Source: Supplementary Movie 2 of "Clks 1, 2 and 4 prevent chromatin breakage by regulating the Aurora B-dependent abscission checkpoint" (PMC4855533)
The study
The authors ask whether the Cdc-like kinases Clk1, Clk2 and Clk4 affect the timing of the last steps of cell division in cultured human cells. They deplete the kinases by siRNA or block them with the inhibitor TG003, and follow the midbody, the microtubule-containing structure in the bridge between two daughter cells.

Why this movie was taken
It is a control, without TG003, for the comparison with inhibitor-treated cells. The cells are human colon carcinoma BE cells transiently expressing mCherry:tubulin, which labels microtubules. This file is the phase-contrast view, in grey, so the tubulin label is not seen here; a separate control movie shows the red fluorescence. Single panel, 40x objective, 37 °C, one frame every 5 min, 9 frames over 40 min. The printed clock is min:sec, from -10:00 to 30:00. The caption does not define time zero; the related figure counts from midbody formation, but it is unsure that this clock does. No scale bar.

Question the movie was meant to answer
In a control cell in cytokinesis, how long does the midbody last?

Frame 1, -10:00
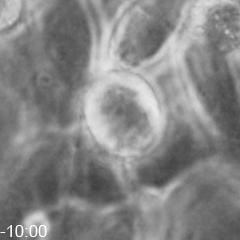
The central cell is in mitosis, rounded up among flat, spread neighbours that look like interphase cells in a crowded BE colon carcinoma layer. In mitosis the actomyosin cortex stiffens, adhesions loosen and osmotic pressure rises, giving the spindle room to work; the thick, near-spherical body that results produces the strong phase halo here. The cell is slightly oval, with a smooth outline and no furrow. Its mottled interior shows no nuclear envelope and no clear metaphase plate or separated chromosome masses, so it could be in late metaphase or early anaphase. The mild elongation may hint at anaphase but doesn't prove it.

In animal cells generally, the anaphase spindle then directs RhoA to the equator, where an actomyosin ring constricts the cell and compacts the central-spindle microtubules into a midbody. That bridge persists until ESCRT-III cuts it, and an Aurora B-dependent checkpoint can delay the cut, for example when chromatin is trapped in the bridge. The study asks whether Clk1, Clk2 and Clk4 influence this timing. This cell, without TG003, supplies the normal baseline. No bridge exists yet, so the midbody's lifetime has not begun. Because tubulin is not visible in this view, the midbody will have to be inferred from the shape of the bridge.

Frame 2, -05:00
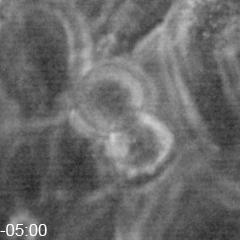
The cell has entered cytokinesis: within five minutes its equator has pinched in from both sides, leaving two rounded lobes joined by a neck of continuous cytoplasm. The lobes lie roughly along the cell's earlier long axis, so the slight elongation in the previous frame fits a cell at or near anaphase onset. Furrowing this fast is typical of human cells, in which RhoA-driven myosin II constricts an equatorial actin ring. The ring is probably now squeezing the central-spindle microtubules together, though neither can be seen here.

The lower daughter has a bulge beside the furrow and a scalloped far edge. These are probably blebs, where membrane detaches from the cortex and relieves the pressure raised by contraction; an overlapping neighbour could also explain the bulge. The upper daughter's softer outline may be only a focus difference.

The neck is still too wide to be a mature midbody bridge, so the midbody's lifetime has probably not begun.

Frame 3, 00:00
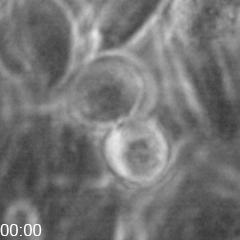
Furrowing is now essentially complete. In five minutes the broad neck has closed into a narrow contact, and each daughter has its own nearly continuous rounded outline. The contractile ring has probably constricted as far as the packed central-spindle microtubules allow, leaving a thin bridge. The matching tubulin movie, whose clock and cell outlines fit this cell, supports this: the midzone microtubules have been compacted to less than half their width five minutes earlier, into a narrow bundle almost three times brighter than the cytoplasm. That fits a clock zero set at midbody formation. The small dark spot with a bright edge where the daughters touch is a poor candidate for the bridge, because it sits to one side of that bundle, by about a fifth of a daughter's diameter; it is more likely a membrane fold at the furrow's edge.

The lower daughter's scalloped edge has smoothed and its bulge no longer stands out, which favours transient blebs over an overlapping neighbour. Its cortex has probably re-formed under the blebs and pulled them in as contraction eased. Both daughters remain rounded, so respreading has hardly begun. A closed furrow is not abscission: microtubules still run between the daughters, and the midbody's lifetime starts about here.

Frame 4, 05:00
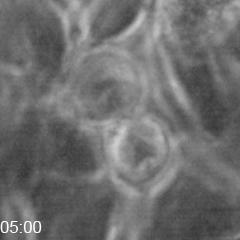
The daughters have passed from furrowing into early mitotic exit, still close to round and with little sign of respreading. The upper one's crescent edge and halo have faded, but contrast has softened in nearby cells too, and the matching tubulin view shows this daughter as round as before and hardly larger. A focus shift therefore explains the fading better than thinning of the cell. The change that does stand out is a small separation: the centres of the daughters are about a tenth farther apart than at clock zero. The lower daughter has begun to lengthen slightly in the tubulin view, although it is still rounded and refractile here. Both cortices are probably still tense, with adhesions only starting to re-form as Cdk1 activity falls.

The dark central area in each daughter has become more irregular, angular in the lower one. This might be chromatin reorganising as nuclei re-form, but no nuclear envelope or nucleoli can be made out.

The dark specks near the junction lie beside the lower daughter, well away from the bridge, so they are not the midbody. The tubulin view shows the midbody bundle still continuous between the daughters and more than twice as bright as the cytoplasm, so abscission has not occurred.

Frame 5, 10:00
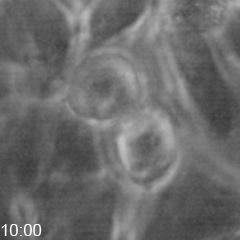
The lower daughter is now the first to change shape, while the upper one stays nearly circular. The lower cell has become a clear oval, about 1.4 times longer than wide in the matching tubulin view, with its long axis pointing away from its sister. Its projected area has not grown, so it is lengthening rather than flattening. Its tense, mitotic cortex is probably relaxing enough to let it fit the space between neighbours, while adhesions only begin to rebuild. The daughters remain pressed together, and their centres have hardly moved farther apart.

In the lower daughter, the angular dark centre has become a broader, rounder, mottled area. Chromatin decondensing inside a re-forming nucleus could do this, but no envelope is resolved, and the whole field is softly focused.

The dark specks beside the lower daughter are no longer distinct. Their loss says nothing about abscission, since they lay away from the bridge. The midbody persists, unseen in phase contrast: the tubulin view shows a narrow bundle between the daughters, twice as bright as the cytoplasm. That is expected this early, because in HeLa cells the bridge microtubules were cut on average 90 minutes after furrowing, before the membrane [PMC10908825].

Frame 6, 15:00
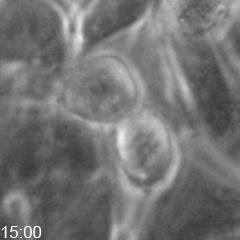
The upper daughter now begins to lose its round shape, in a polarised way. On the side facing away from its sister, its lower edge has straightened outward and leads into a broad, low-contrast margin. The opposite side keeps a sharp, curved rim, and the cell as a whole is still close to round. Neighbouring cell borders are crisper than before, so defocus is unlikely to explain the change, though overlap with a neighbour could. Probably the polar cortex is softening, with Rac-driven actin protrusion and new integrin adhesions acting on that side first. In HeLa cells, pulling by the daughters puts the intercellular bridge under tension, and high tension delays abscission rather than hastening it [PMC9730121].

The lower daughter is ahead in elongation: it is now about one and a half times longer than wide, against about 1.1 for its sister, although its bright rim shows that it is still thick. Its far end tapers slightly toward bright strands, which may be its own attachments or neighbours' borders. Its centre is still mottled, consistent with chromatin decondensing, but no nuclear envelope is resolved.

The daughters still touch and no bridge is resolved in phase contrast. The matching tubulin view shows the midbody persisting as a thin bundle, about twice as bright as the cytoplasm.

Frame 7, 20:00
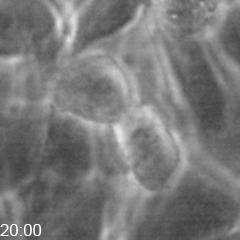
Both daughters are now leaving the round mitotic shape, with the lower one still ahead. Its outline has lengthened further away from the upper daughter, its outer side has become angular, and its bright halo has thinned at the far end. Its projected area in the matching tubulin view is unchanged, so it is reshaping into an oval more than spreading, unless thin margins go undetected. Measured against the neighbours, because the whole field has drifted, its body has moved outward while the upper daughter has moved much less, and the gap between their centres has widened. Probably cortical tension is falling while protrusion and new adhesions draw it into space between neighbours. Its far end is now rounded and lies beside the bright strands, so they are more likely neighbours' borders than its own attachments, as I had suggested.

The upper daughter keeps its open polar margin and has become slightly oval. Both interiors look broader and more even, compatible with nuclear re-formation, though no envelope is resolved.

Pale material still joins the daughters where they touch. The bridge runs there: the tubulin view shows a short midbody bundle at this site, still continuous but now only about 1.6 times as bright as the cytoplasm. Its microtubules are thinning out or shortening, without a visible cut.

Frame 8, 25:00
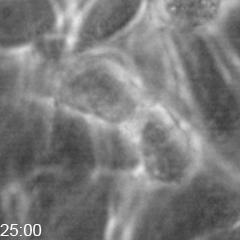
The upper daughter now changes shape most clearly, following its sister out of the round mitotic form. Its body has become an oval with a straighter outer side, and its near edge has extended toward its sister once the field's drift is allowed for. The lower daughter, already elongated, has shifted slightly farther outward, and its sharp rim has become broader and more diffuse, as expected if its edge is thinning. The centres of the two cells therefore move farther apart even as the upper one reaches toward the junction. Neither cell's projected area has clearly grown in the matching tubulin view, so this is mainly reshaping. Probably, falling cortical tension and new adhesions are letting both cells fit the space left by their neighbours.

The bright seam beside the lower daughter has broadened into a pale wedge where the daughters and a neighbour meet. This could be thin cytoplasm spreading into the corner, or overlapping cell edges.

The lower daughter's interior now shows a rounded dark patch and small pale granules. These could reflect nuclear re-formation and returning organelles, but no envelope is resolved.

A thin dark line follows this daughter's outer border, so it is more likely a cleft with a neighbour than the bridge. The tubulin view places the bridge in the pale junction instead, where a short midbody remnant is still distinct, about 1.5 times as bright as the cytoplasm.

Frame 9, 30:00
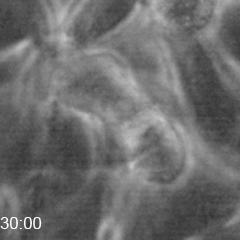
The upper daughter keeps leaving its mitotic shape, while the lower one has stopped lengthening. The upper cell's rounded edge facing its sister has dissolved into a low-contrast margin, leaving an elongated body that is becoming hard to tell from its spread neighbours. Softer focus across the field exaggerates this, but the shape change continues the earlier trend, and its projected area may now be growing a little. Probably its relaxed cortex and new adhesions are letting thin cytoplasm spread around the junction. The centres of the daughters are still moving apart.

The lower daughter is slightly shorter and broader than five minutes ago. It keeps a curved outer rim, so it is probably still the thicker cell. Its dark interior now narrows toward its sister, and a fine pale streak enters it from the bright corner it shares with a neighbour. The streak is probably a membrane fold or overlapping edge; it does not link the daughters and lies well away from the bridge. Neither nucleus is resolved.

The pale zone between the daughters persists. In the matching tubulin view, only a faint spot remains there, barely above the cytoplasm, so most midbody microtubules have disappeared. That is midbody disassembly, not proof of abscission: the daughters still touch, and in HeLa cells the membrane is cut later than the microtubules [PMC10908825].

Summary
A rounded mitotic cell divides into two daughters, which then slowly leave the round mitotic shape among crowded neighbours. At -10:00 the cell is nearly spherical, as expected with a tense cortex and weak adhesions. By -05:00 its equator has pinched in, leaving a broad neck, and one daughter has a bulge and a scalloped edge that are probably blebs. By 00:00 the furrow has closed to a narrow contact. In animal cells generally, a RhoA-driven actomyosin ring does this and packs central-spindle microtubules into a midbody, which ESCRT-III later helps to cut; none of these molecules is visible in this view.

The lower daughter changes shape first: it is oval by 10:00 and lengthens until 20:00–25:00, when it is about 1.7 times longer than wide. The upper one stays nearly circular until 10:00, opens a low-contrast margin away from its sister at 15:00, and elongates toward the junction at 20:00–30:00. Until 25:00 the projected areas hardly grow, so this is mainly reshaping, with little sign of real spreading. Falling cortical tension and renewed adhesion probably drive it. Neither nucleus is clearly resolved.

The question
Phase contrast alone does not give the midbody's lifetime: the neck closes between -05:00 and 00:00, and from then on the daughters stay in contact, with pale material hiding the bridge. The dark spot at the contact at 00:00 lay beside the bridge and was not the midbody.

The matching tubulin movie gives an answer, because its clock and cell outlines fit this same cell. The midzone is broad at -05:00 and a compact bundle at 00:00, so clock zero fits midbody formation. The bundle then fades gradually, from about 2.7 times the cytoplasm's brightness at 00:00 to 2.0 at 10:00–15:00, 1.5 at 25:00 and 1.2 at 30:00. The midbody microtubules therefore last at least 25 minutes and are nearly gone at 30 minutes. Bleaching alone does not explain this, since the cytoplasm dims by only about a quarter; focus may contribute. In the TG003 tubulin movie, by comparison, the bridge signal has lost its continuity by 10:00 and has parted by 15:00. These are single cells. Loss of microtubules is also not membrane scission: in HeLa cells the membrane is cut later [PMC10908825], and no abscission is seen here.

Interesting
The daughters change shape out of step: the lower is clearly oval by 10:00, the upper only by 20:00–25:00, although the lower still has the thicker rim at 30:00. Neighbours may limit free substrate, or the daughters may have inherited different adhesions. The asymmetry is clear, its cause is not. Dividing cells on micropatterns with equal space, with labelled paxillin, would separate these.

At 00:00 the upper daughter looks wider than the lower. In the tubulin view its area is less than a fifth larger. Division may have been slightly unequal, or the upper cell may simply be flatter or at a different focus. My confidence is low; a cytoplasmic volume label with confocal z-stacks would measure it.

The centres of the daughters move apart throughout, by about a third between 00:00 and 30:00, while the midbody microtubules fade. In HeLa cells, a bridge under high tension delays abscission, and daughters move back toward each other shortly before the cut [PMC9730121]; no such return is seen here. The separation is clear, but tension on this bridge is a guess. Laser cutting of the bridge or traction force microscopy, with labelled tubulin and CHMP4B, could test whether it is loaded while its microtubules disassemble.

